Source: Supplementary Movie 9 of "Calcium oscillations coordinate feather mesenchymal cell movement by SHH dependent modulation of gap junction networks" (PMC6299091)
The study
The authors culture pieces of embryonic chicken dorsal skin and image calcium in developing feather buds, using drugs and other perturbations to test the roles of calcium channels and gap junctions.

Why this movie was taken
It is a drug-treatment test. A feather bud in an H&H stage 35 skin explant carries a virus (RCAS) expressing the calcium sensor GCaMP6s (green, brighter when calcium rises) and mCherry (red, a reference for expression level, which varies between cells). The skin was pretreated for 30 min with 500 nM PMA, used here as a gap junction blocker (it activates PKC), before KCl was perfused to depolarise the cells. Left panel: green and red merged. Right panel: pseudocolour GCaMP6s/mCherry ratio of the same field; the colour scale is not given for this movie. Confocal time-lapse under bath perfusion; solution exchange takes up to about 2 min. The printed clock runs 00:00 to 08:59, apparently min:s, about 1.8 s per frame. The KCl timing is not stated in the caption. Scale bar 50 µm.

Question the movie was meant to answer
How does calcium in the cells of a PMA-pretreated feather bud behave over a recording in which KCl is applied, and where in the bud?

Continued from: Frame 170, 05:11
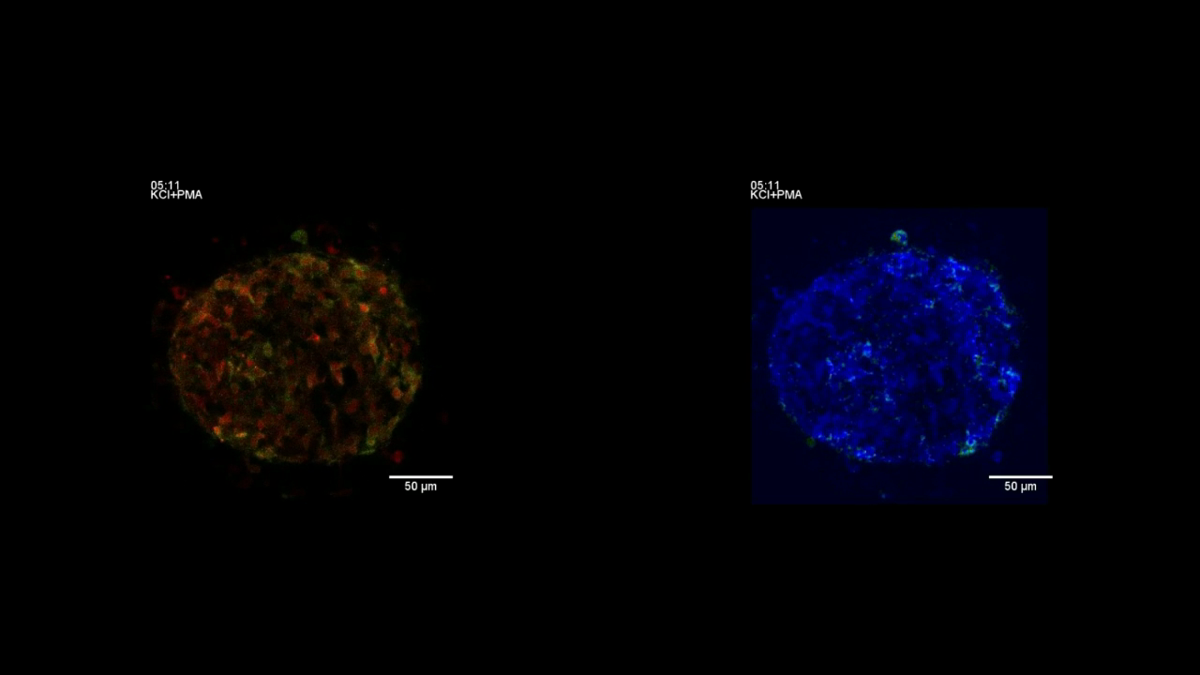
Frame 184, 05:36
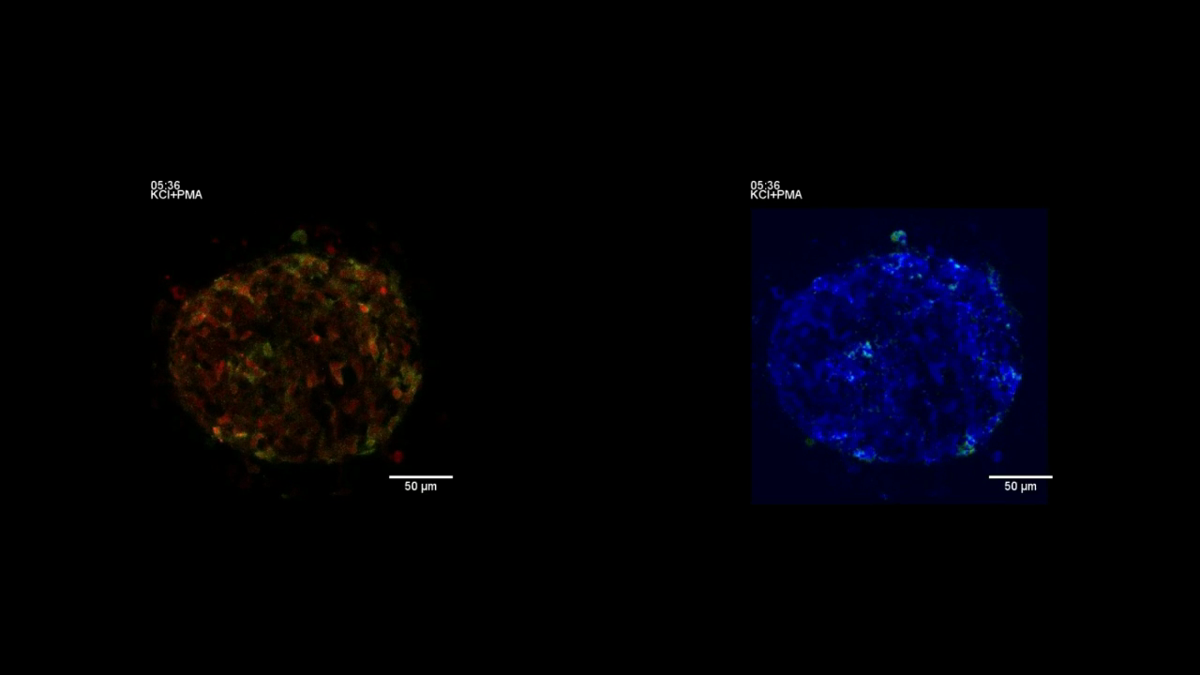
The bud core is past its peak and starting to lose calcium, about 155 s after the switch to KCl+PMA, although KCl is still flowing. Its average GCaMP6s/mCherry ratio slips by about 6%, to 2.3 times baseline, while mCherry holds. A decline under continued depolarisation could come from calcium channels inactivating, from pumps catching up, or from stores running down if they contributed.

The strongest cell left of centre does not follow the average. Its ratio rises a little further, to about seven times its baseline, and its signal often forms a ring, probably cytoplasm around a sensor-poor nucleus. The site below it and another toward the upper right also hold close to their peaks. The cells on its left stay strongly raised in the merged image even as their patches thin in the ratio display.

Cells sharing one bath thus begin to diverge in time as well as strength. Weak coupling under PMA could allow that, but so could differences in channel inactivation or calcium clearance, and the ratio cannot separate these.

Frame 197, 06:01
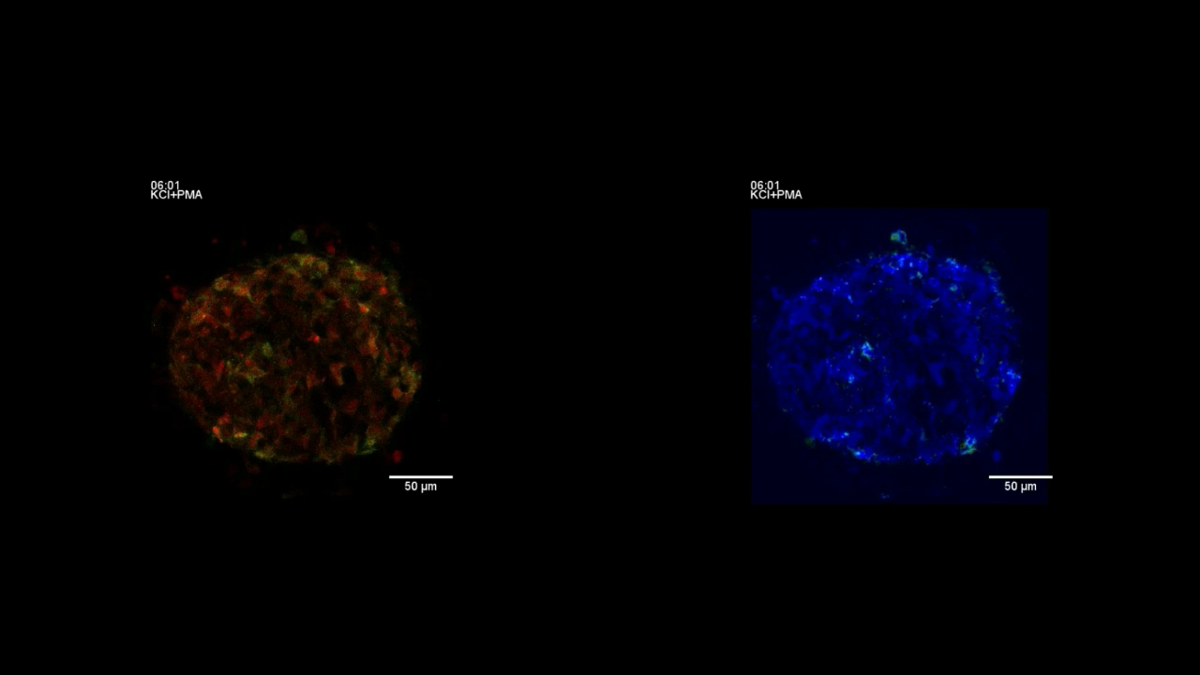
Most of the bud core keeps losing calcium while its strongest cells hold on, about 3 min after the switch to KCl+PMA. The core's average GCaMP6s/mCherry ratio drops to about 2.1 times baseline by 06:01, a fifth of the way back toward rest in the 25 s since 05:36 and the preceding half minute, with mCherry steady and KCl still labelled as flowing. Declining entry through inactivating channels, or rising clearance, would do this across many cells.

The cell left of centre keeps about seven times its baseline in this interval, and the smaller site below it holds near its peak. A cell that stays level while its neighbours fall is probably still balancing entry against clearance, although slow clearance alone could look similar. The cells on its left side decline with the rest of the core. The weak specks deeper in the core come and go and add no separate event.

No rise travels between these sites. The edge does not stay constant: the left rim and the upper shoulder have lost almost all of their high ratio, whereas the lower right flank is still raised.

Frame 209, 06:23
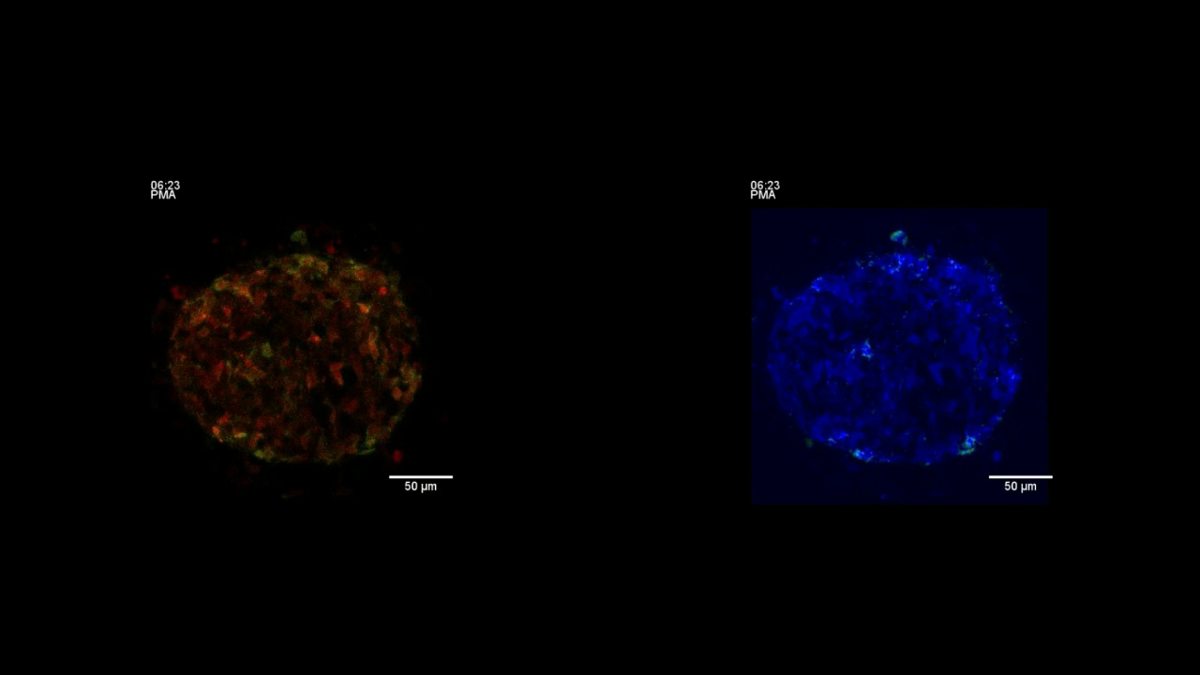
KCl is now being washed out: the printed label returns from KCl+PMA to PMA between 06:01 and 06:04, ending about 3 min of KCl. Exchange takes up to about 2 min, so the cells are probably still partly depolarised.

The bud core continues the decline it had begun before the switch. Its average GCaMP6s/mCherry ratio falls from about 2.1 to 1.8 times baseline by 06:23, while mCherry holds, and most of the mesenchyme is still above rest. Because the fall started under KCl and does not break sharply at the switch, washout cannot be its only cause.

The strongest cells now join it. The site below the persistently active cell, level until 06:01, drops by about a quarter, and the persistent cell itself begins to fall, by about a tenth. That their plateaus end within 20 s of the label change fits falling potassium letting membranes repolarise and calcium channels close while pumps clear calcium. No rise passes to neighbours. At the edge, the lower right flank stays raised, but the upper shoulder has gone quiet.

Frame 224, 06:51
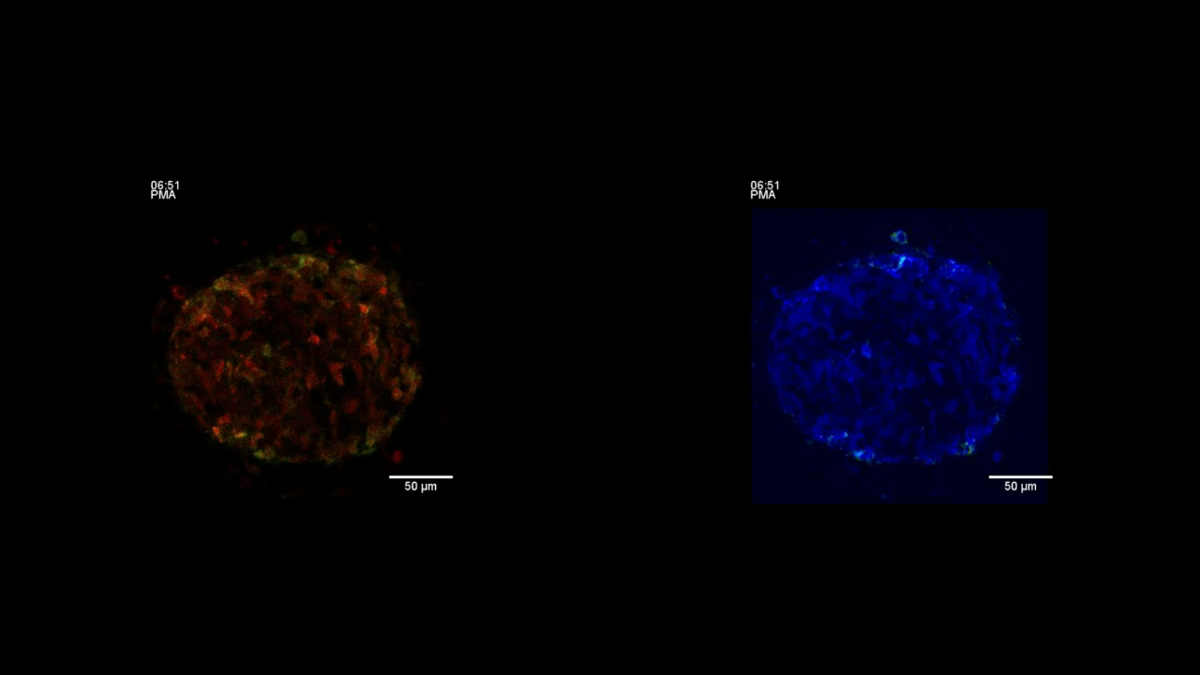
The whole bud core is clearing calcium over the first 50 s after the switch back to PMA alone. Its average GCaMP6s/mCherry ratio falls from about 1.8 to 1.5 times baseline between 06:23 and 06:51, with mCherry unchanged, so the loss is of calcium signal and not of expressing cells. Falling potassium would let membranes repolarise and calcium channels close while pumps return calcium to the ER or out of the cell.

The persistently active cell falls with the rest but from higher up: it loses about a quarter of its ratio and shrinks from a bright cluster to a weak patch in the ratio display, yet it still stands well above its baseline. The cells on its left decline in step. The end of these plateaus on washout supports depolarisation-driven entry, although one recording cannot exclude coincidence. No rise passes to neighbours.

The lower right flank, raised since KCl arrived, now fades too, with little change in mCherry, so part of the edge did follow KCl. The upper cluster keeps its high ratio and flickers brighter, so that signal does not.

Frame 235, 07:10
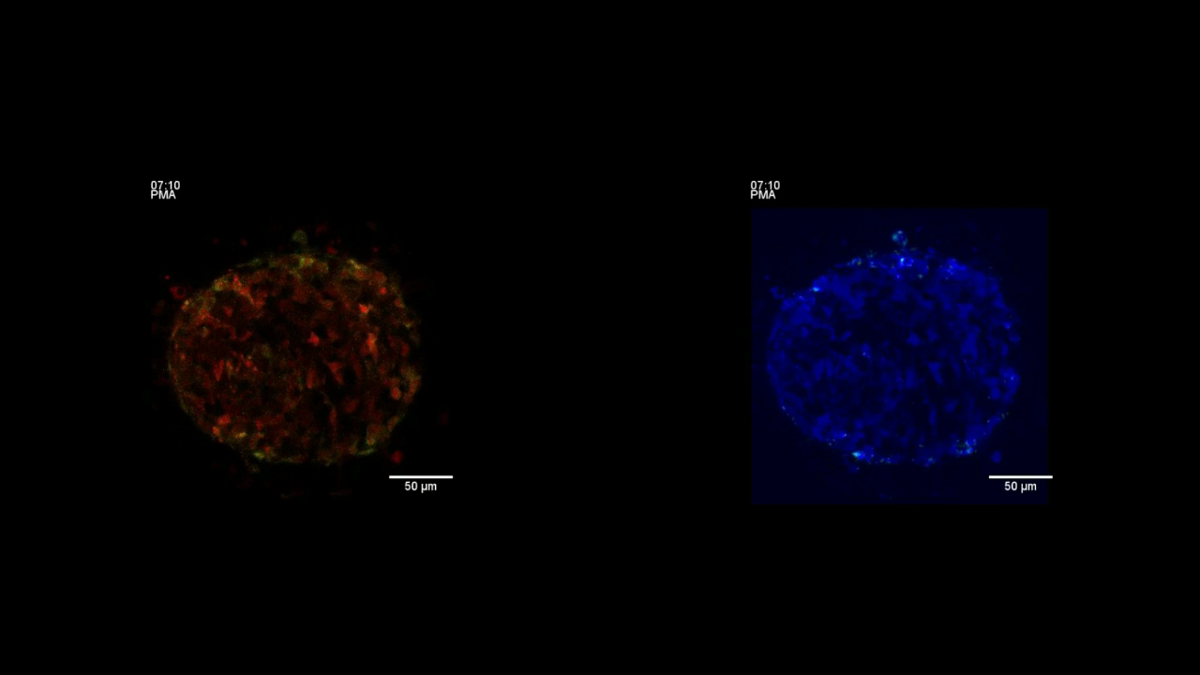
The bud core is still clearing calcium a little over a minute after the switch back to PMA alone. Its average GCaMP6s/mCherry ratio falls from about 1.5 to 1.25 times baseline between 06:51 and 07:10, and about a third of the core remains clearly raised.

The strongest cell left of centre is slowest to recover. It thins to a few specks in the ratio display by 07:10, but its GCaMP6s still keeps nearly half of its rise above baseline, so it is not yet at rest. GCaMP6s generally releases calcium within a few seconds, so a fall drawn out over more than 45 s probably follows the cell's own calcium as potassium washes out, channels close and pumps catch up. Slower clearance in this cell remains possible. The mCherry profiles are also changing across the bud, so a small focus change may exaggerate the final step.

No rebound or spread appears. The lower right flank loses more of its high ratio, while the upper cluster is more broken and an upper-left spot brighter, within their usual flicker.

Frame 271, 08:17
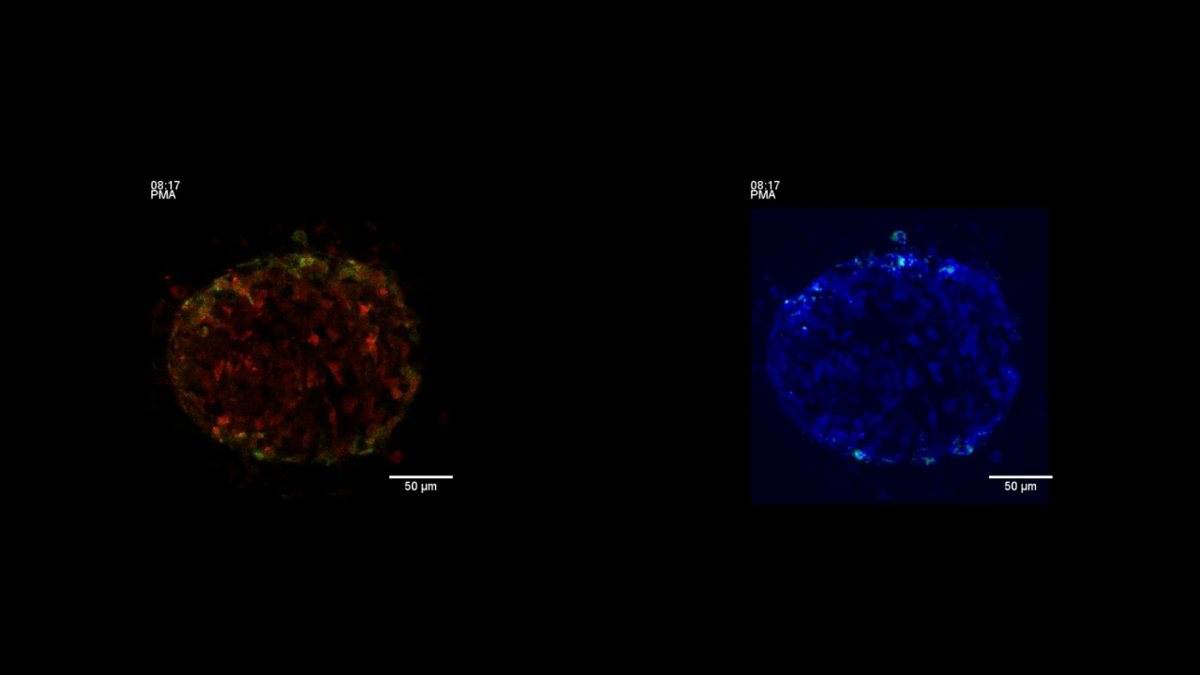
The bud core returns to rest: its average GCaMP6s/mCherry ratio reaches baseline at about 07:40 to 07:50, and the strongest cell left of centre follows at about 08:05, two minutes after the switch to PMA alone. A tissue-wide rise that ends with washout and does not return supports calcium entry driven by depolarisation, with the strongest responder last to clear.

The edge now behaves differently. From about 07:33, cells just inside the upper-left flank gain raised ratio patches that build to 08:17, including one spot about 25 µm in, whose GCaMP6s rises by about 60% from 07:10 with little change in mCherry. The upper cluster, its neighbour toward the upper right and the lower edge also strengthen. Coming after potassium has fallen, this is unlikely to be direct depolarisation. Stress, prolonged PMA or spontaneous store release could raise calcium there. The section has also shifted, however: mCherry profiles differ from those at baseline, and the upper edge gains mCherry as well. Some high-ratio edge cells may simply have moved back into view. The rise appears at separate edge sites, with no front entering the core.

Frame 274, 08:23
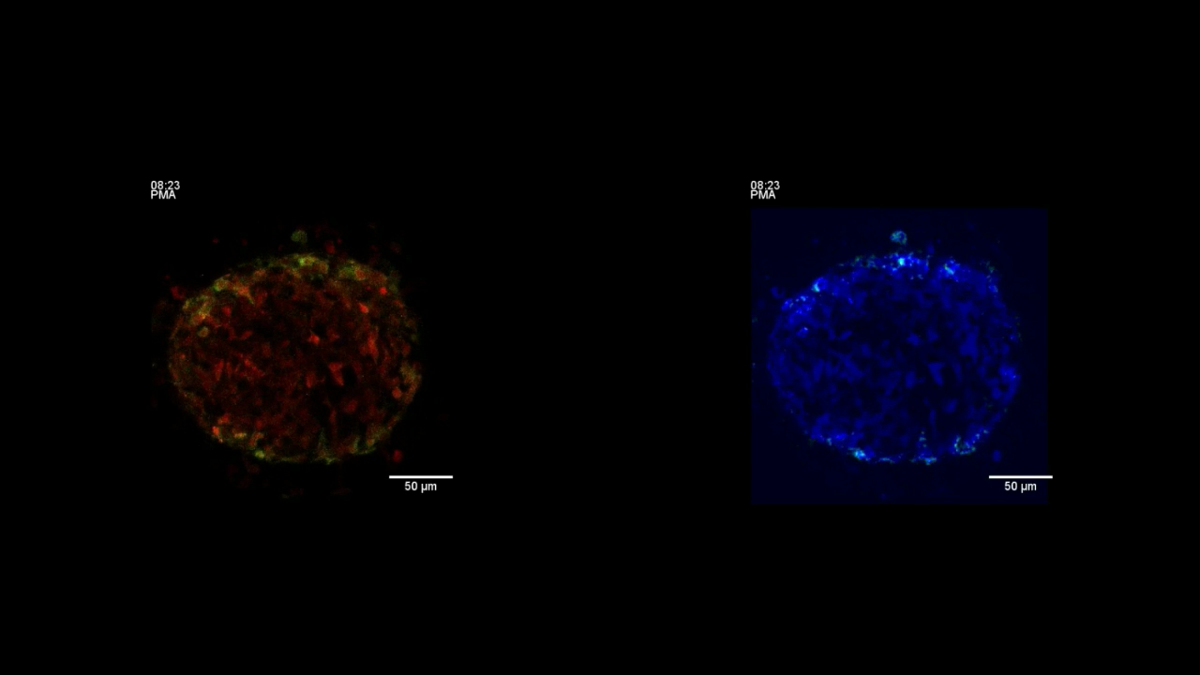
The bud core stays at rest more than two minutes after the switch back to PMA alone: its mesenchyme-like cells keep a low GCaMP6s/mCherry ratio, and none of them reactivates.

The edge cells show more high-ratio sites, but probably because the section now cuts them differently. By 08:20 a compact spot with a ring-like cell profile appears on the upper-left shoulder and holds to 08:23. Specks also extend inward from the lower edge and appear along the upper-right flank. These sites are far apart and change within about 3 s, with no front between them. Meanwhile the detached cell above the bud goes from an open ring to a fuller disc, and new round profiles sharpen on the left and right flanks. This favours the tilt or focus shift raised at 08:17 over stress or store release, although a local calcium rise in the shoulder cell remains possible. The lower-edge cluster brightens and fades again, within its flicker.

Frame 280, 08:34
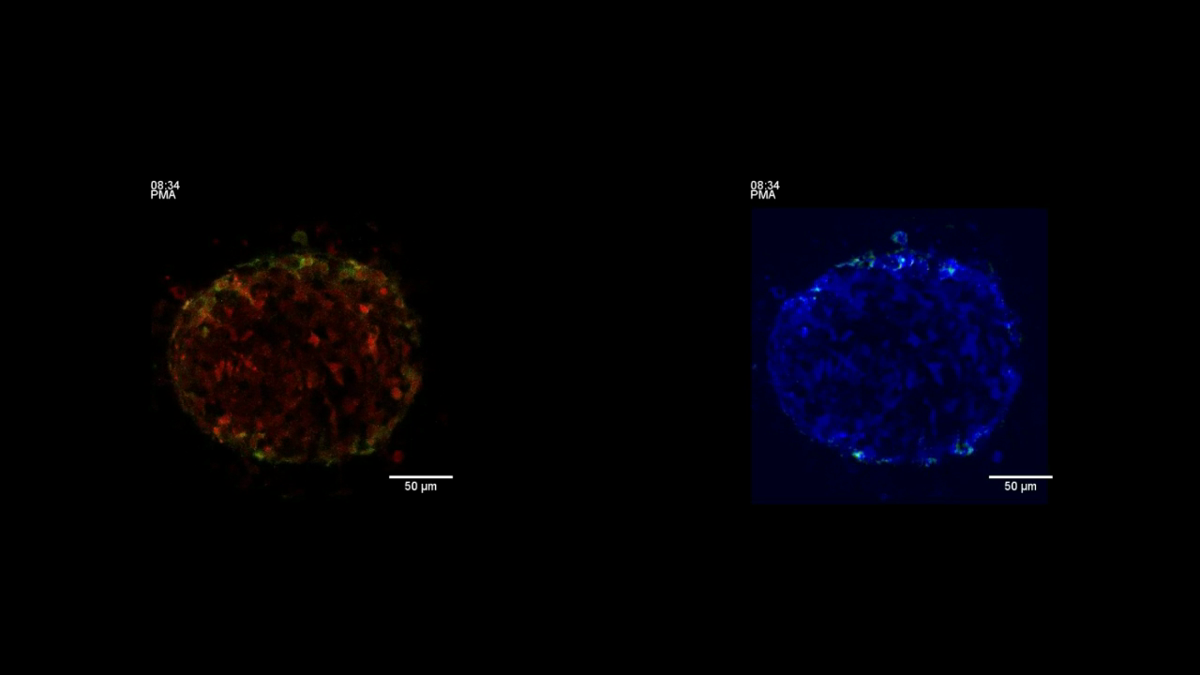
The bud core stays at rest about two and a half minutes after the switch back to PMA alone: its mesenchyme-like cells keep their low GCaMP6s/mCherry ratio, and neither the earlier responding cell nor any neighbour reactivates.

The edge cells redistribute their high-ratio sites rather than gaining more overall. The upper-left shoulder spot weakens and loses its ring-like profile by 08:34, left-flank patches thin, and the specks reaching inward from the lower edge mostly disappear. Meanwhile a thin strip along the upper edge extends toward the left, and small patches appear on the right flank from about 08:31. The detached cell above the bud returns from a fuller disc to an open ring over the same seconds, so the optical section is probably moving through different parts of these cells. This weakens the possible calcium rise in the shoulder cell, though a brief local transient cannot be excluded. No front links the edge sites or enters the core.

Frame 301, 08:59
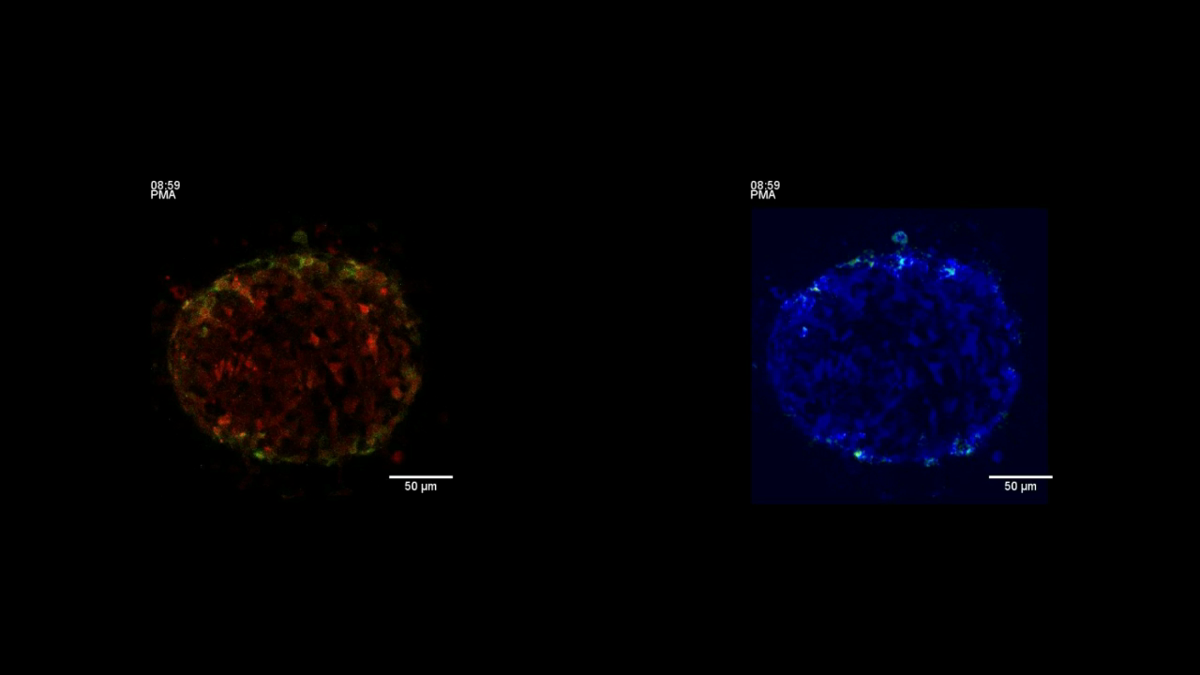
The bud core ends the recording at rest, almost three minutes after the switch back to PMA alone: its mesenchyme-like cells keep a low GCaMP6s/mCherry ratio, and the earlier responders stay silent.

One cell slightly inside the upper-left flank keeps its raised ratio from 08:34 to 08:59 and ends a little brighter, with a GCaMP6s-rich profile at the same place in the merged image and steady mCherry. This makes a real, cell-restricted calcium elevation more plausible there. The shoulder and lower-edge sites also end brighter, but the detached cell becomes a fuller disc again, so shifting focus may contribute. The image is essentially held at the end, so those last levels are effectively a single time point.

Overall, KCl gave a slow, reversible calcium rise across almost the whole core, about 2.5-fold on average and about sevenfold in the strongest cell, with no wave. An untreated bud of the same stage (Supplementary Movie 5) rises about sixfold. The weaker response here is compatible with reduced coupling under PMA, but PKC effects on calcium channels or clearance, or differences between buds, remain possible.

